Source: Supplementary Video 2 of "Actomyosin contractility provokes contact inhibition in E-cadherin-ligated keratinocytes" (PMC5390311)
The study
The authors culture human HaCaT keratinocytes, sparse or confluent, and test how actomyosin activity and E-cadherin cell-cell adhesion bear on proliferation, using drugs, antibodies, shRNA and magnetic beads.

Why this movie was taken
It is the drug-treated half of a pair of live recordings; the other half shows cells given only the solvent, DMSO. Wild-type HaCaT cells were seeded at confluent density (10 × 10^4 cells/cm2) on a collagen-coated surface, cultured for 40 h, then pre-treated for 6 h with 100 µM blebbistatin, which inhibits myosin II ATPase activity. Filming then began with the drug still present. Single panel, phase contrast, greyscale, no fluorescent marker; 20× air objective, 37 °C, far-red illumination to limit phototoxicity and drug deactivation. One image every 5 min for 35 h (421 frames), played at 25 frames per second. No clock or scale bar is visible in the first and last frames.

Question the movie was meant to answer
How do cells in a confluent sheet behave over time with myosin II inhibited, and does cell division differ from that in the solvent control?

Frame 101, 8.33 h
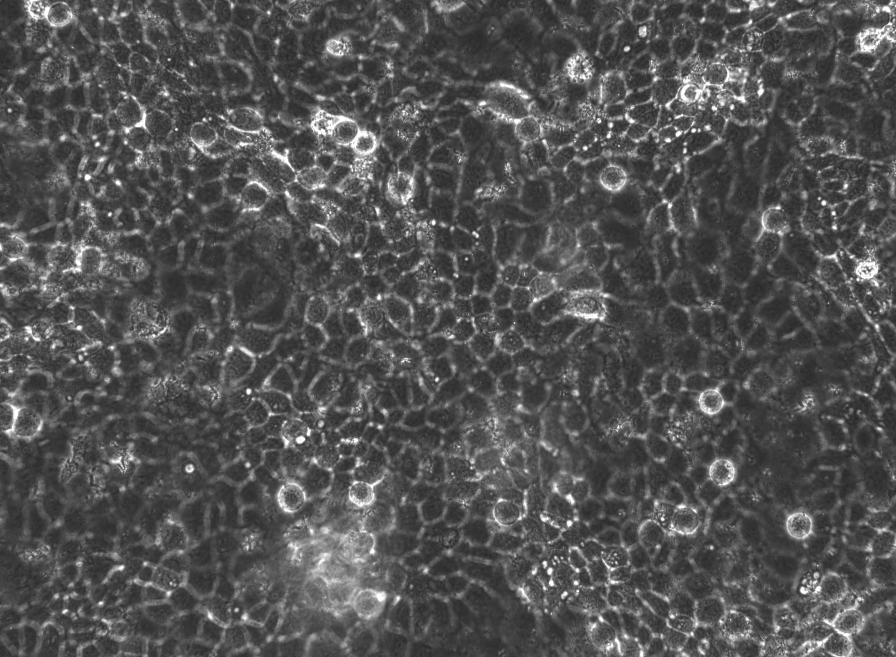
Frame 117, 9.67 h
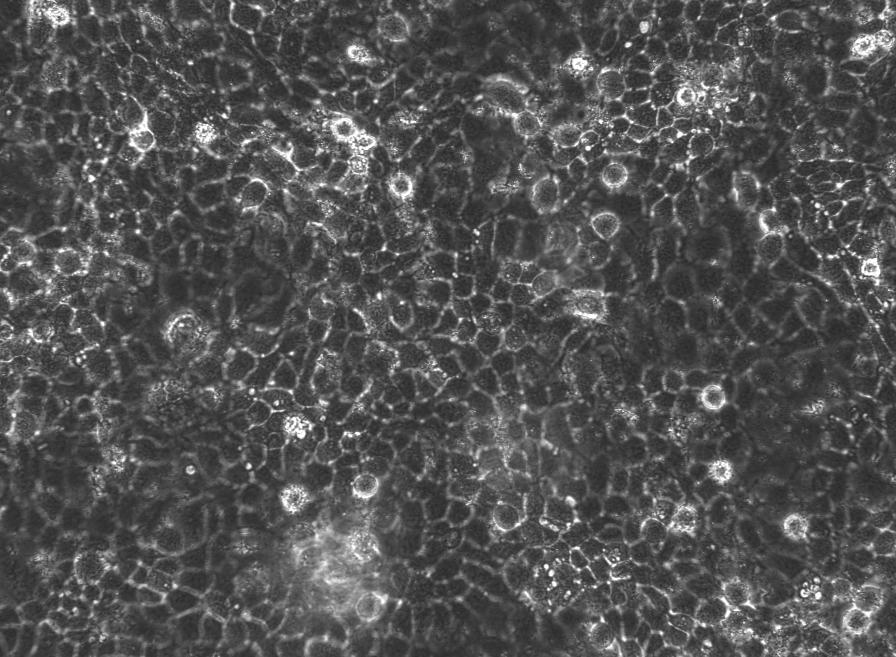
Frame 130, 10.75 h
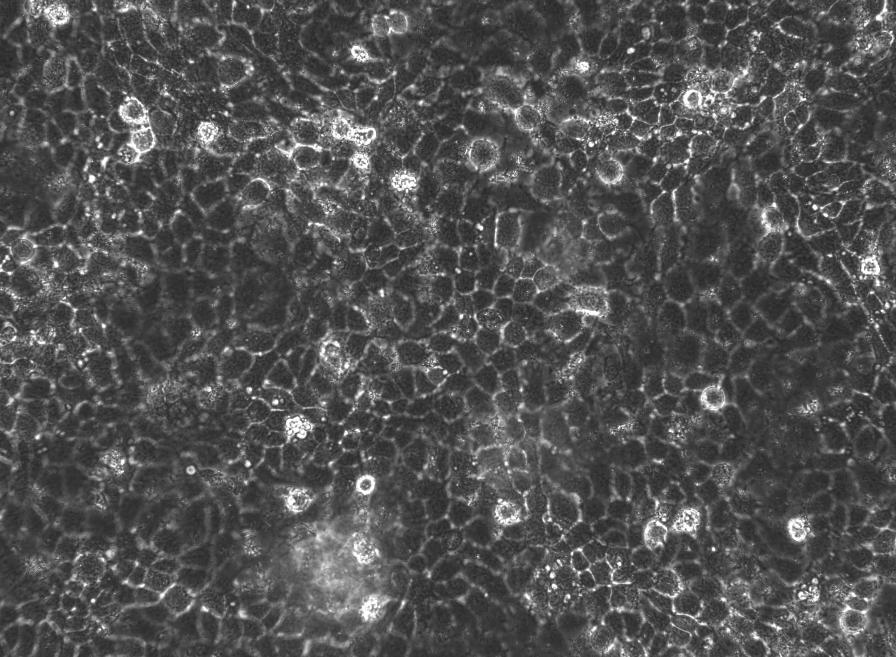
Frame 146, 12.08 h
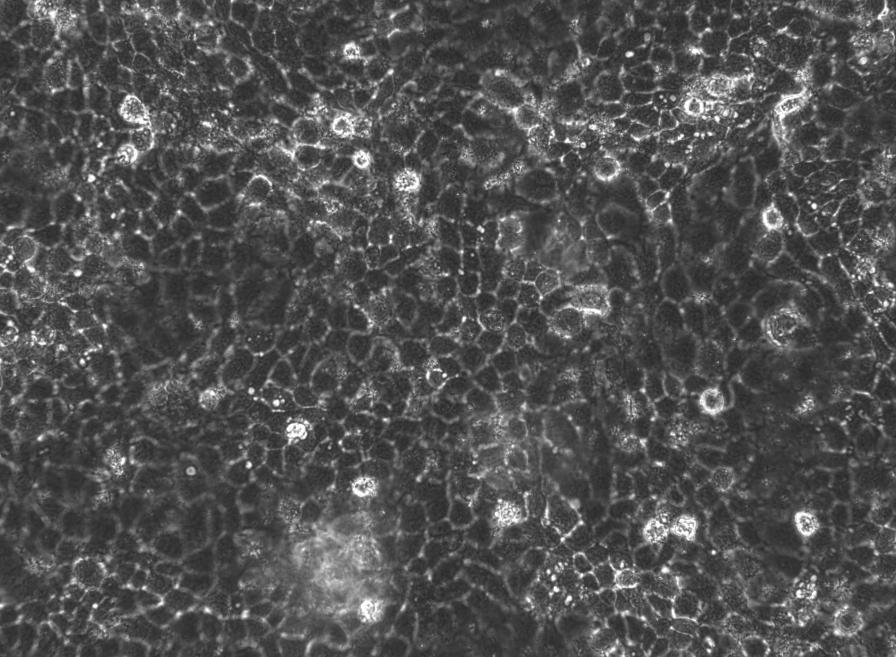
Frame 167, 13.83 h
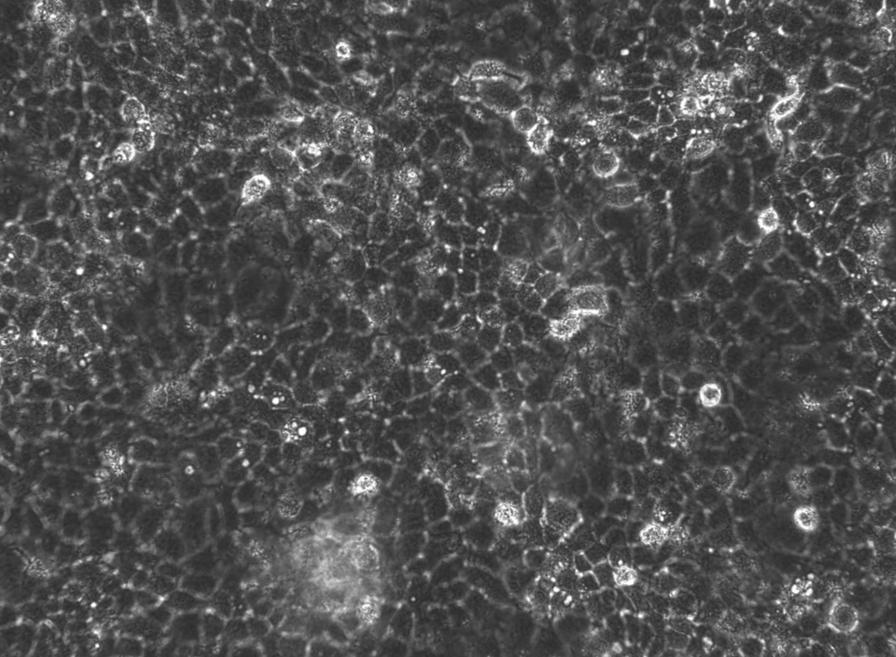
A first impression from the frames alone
A furrow may form after a cell has already lost its rounded shape, in the place where a sphere had flattened about an hour earlier. The notes treat two events separately: a teardrop-tipped sphere that flattens by about 10.6 h, and a cell that draws in from about 10.8 h, is indented on both sides at 11.75-12.1 h and smooths by about 12.4 h. In the close-up they lie in nearly the same place relative to the neighbouring round cell (teardrop at 9.67-10.00 h, narrow oval at 11.00 h). A barrel-shaped cell with bright edges then appears close by at 13.83-14.00 h. If this is one cell, it left the round state and only then tried to cleave, perhaps more than once. Other work describes adhesion-dependent, myosin II-independent cytokinesis, in which the spreading poles pull the cell apart, so a late shallow furrow could be traction-driven and not made by a residual contractile ring. That it is one cell, and that traction drives the furrow, are inferences.

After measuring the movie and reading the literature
Late furrow is three neighbouring cells, not one
The three events that looked like one cell flattening and then pinching belong to three neighbouring skin cells, one of which pinched briefly as it left its own rounded state and failed to divide.

Two tests could not be run. There is no DNA label, so mitosis is inferred, and nothing reads force or adhesion, so the traction idea is untested. The tracking test that the finding asked for could be run, and it came out against it: three events, three different cells, none of which was seen to flatten and then furrow.

The teardrop cell, below the long-lived round cell, is brightest at frame 121 (10.0 h) and flattens from about frame 123. It stays in place as a flat cell without a visible notch to frame 236. The indented cell lies about 99 px away, roughly three cell diameters, and is in view as a flat-sided rectangle while the teardrop rounds. It has its own rounding, brightest at frame 136 (11.25 h). A two-sided notch, about 2 px deep on each side, is present at frames 143-149 and is smoothing by 152. The barrel at 13.8-14.0 h is a third cell, outlined above the flattened teardrop cell while both are present. Drift is at most 2 px.

Some measurements are less clean. The teardrop cell narrows by 2.5 px as it lengthens during flattening. No paired notch is measured to frame 132, but its faint right edge defeats the fit over frames 135-147, so there the absence rests on the eye. The indented cell's notch begins about 25 min after its halo peak, while the cell is still drawn in, yet is deepest after its area has relaxed from 578 to 640-680 px2. So furrowing overlaps the beginning of spreading. It does not follow completed flattening.

The one cell of Supplementary Video 3 takes a similar course by eye: brightest near frame 43, indented from about 45, fading by about 61. In DMSO, 3 of 4 rounded cells inspected split directly from the round state; the fourth was unclear. Poles pulling apart can start furrows in models and in Dictyostelium, but elongation with residual myosin would look the same here.

The source paper already shows the real event. Its Supplementary Fig. S1c blebbistatin series appears by eye to be this very cell, at 40 min steps matching about frames 128, 136, 144, 152 and 160, and the legend states that it failed to divide. Main Figures 1-5 hold no division sequence. The linkage is wrong, the single genuine furrow is the authors' own example of failed division, and nothing is left as new.

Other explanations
1. One cell flattens, then cleaves (the reader's idea). Against: T and I coexist 99 px apart, and T remains flat in place to frame 236. About 1%.
2. B is T trying again. Against: both outlined together at 164-180, centres about 30 px apart, one above the other. About 2%.
3. Traction from spreading poles helps to make I's notch. For: elongation 30 to 34.5 px with narrowing, overlapping early relaxation; models allow it. Against or unresolved: anaphase elongation with residual myosin predicts the same; no force, adhesion or chromosome readout. About 25% as a contributor; test cannot be run here.
4. I's notches are neighbour or optical effects. Against: opposite each other, about 2 px each at 143, 146 and 149, traced in the overlay. About 8%.

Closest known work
PMC5390311 (source; opened): the same movie and, by eye, the same indented cell, shown as failed division; it differs only in not making the one-cell late-furrow claim. This is nearest, and nothing is left as new. PMC3343096 (opened in passages): model and Dictyostelium data in which protrusion and adhesion start a furrow without myosin II; other organism. It cites Kanada et al. 2005 on adhesion-dependent, ring-independent furrowing in mammalian cells, which I did not find in the searchable set. PMC4949487 (opened in passages): focal adhesions shape the furrow in HeLa and MDCK; no furrowing under myosin II inhibition in the passages read. PMC5673306 (abstract only): cleavage starts by contraction of an equatorial actomyosin network.

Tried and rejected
Late furrow sought in T (to frame 236) and in a third rounding neighbour N at (540,194) (to about frame 154): none seen. An automatic finder of transiently round cells mostly returned floating or dying cells under blebbistatin, so no movie-wide rate is claimed. B's halo is contaminated by the long-lived round cell; B's outline fit shrinks after 170 and its paired dents (about 1.2 px) are inconclusive. The outline fit lost the Supplementary Video 3 cell after frame 51 and the DMSO cell at 198, so those are described by eye. In DMSO 3 of 4 rounded cells visibly split; the fourth (476,200) was not clear.

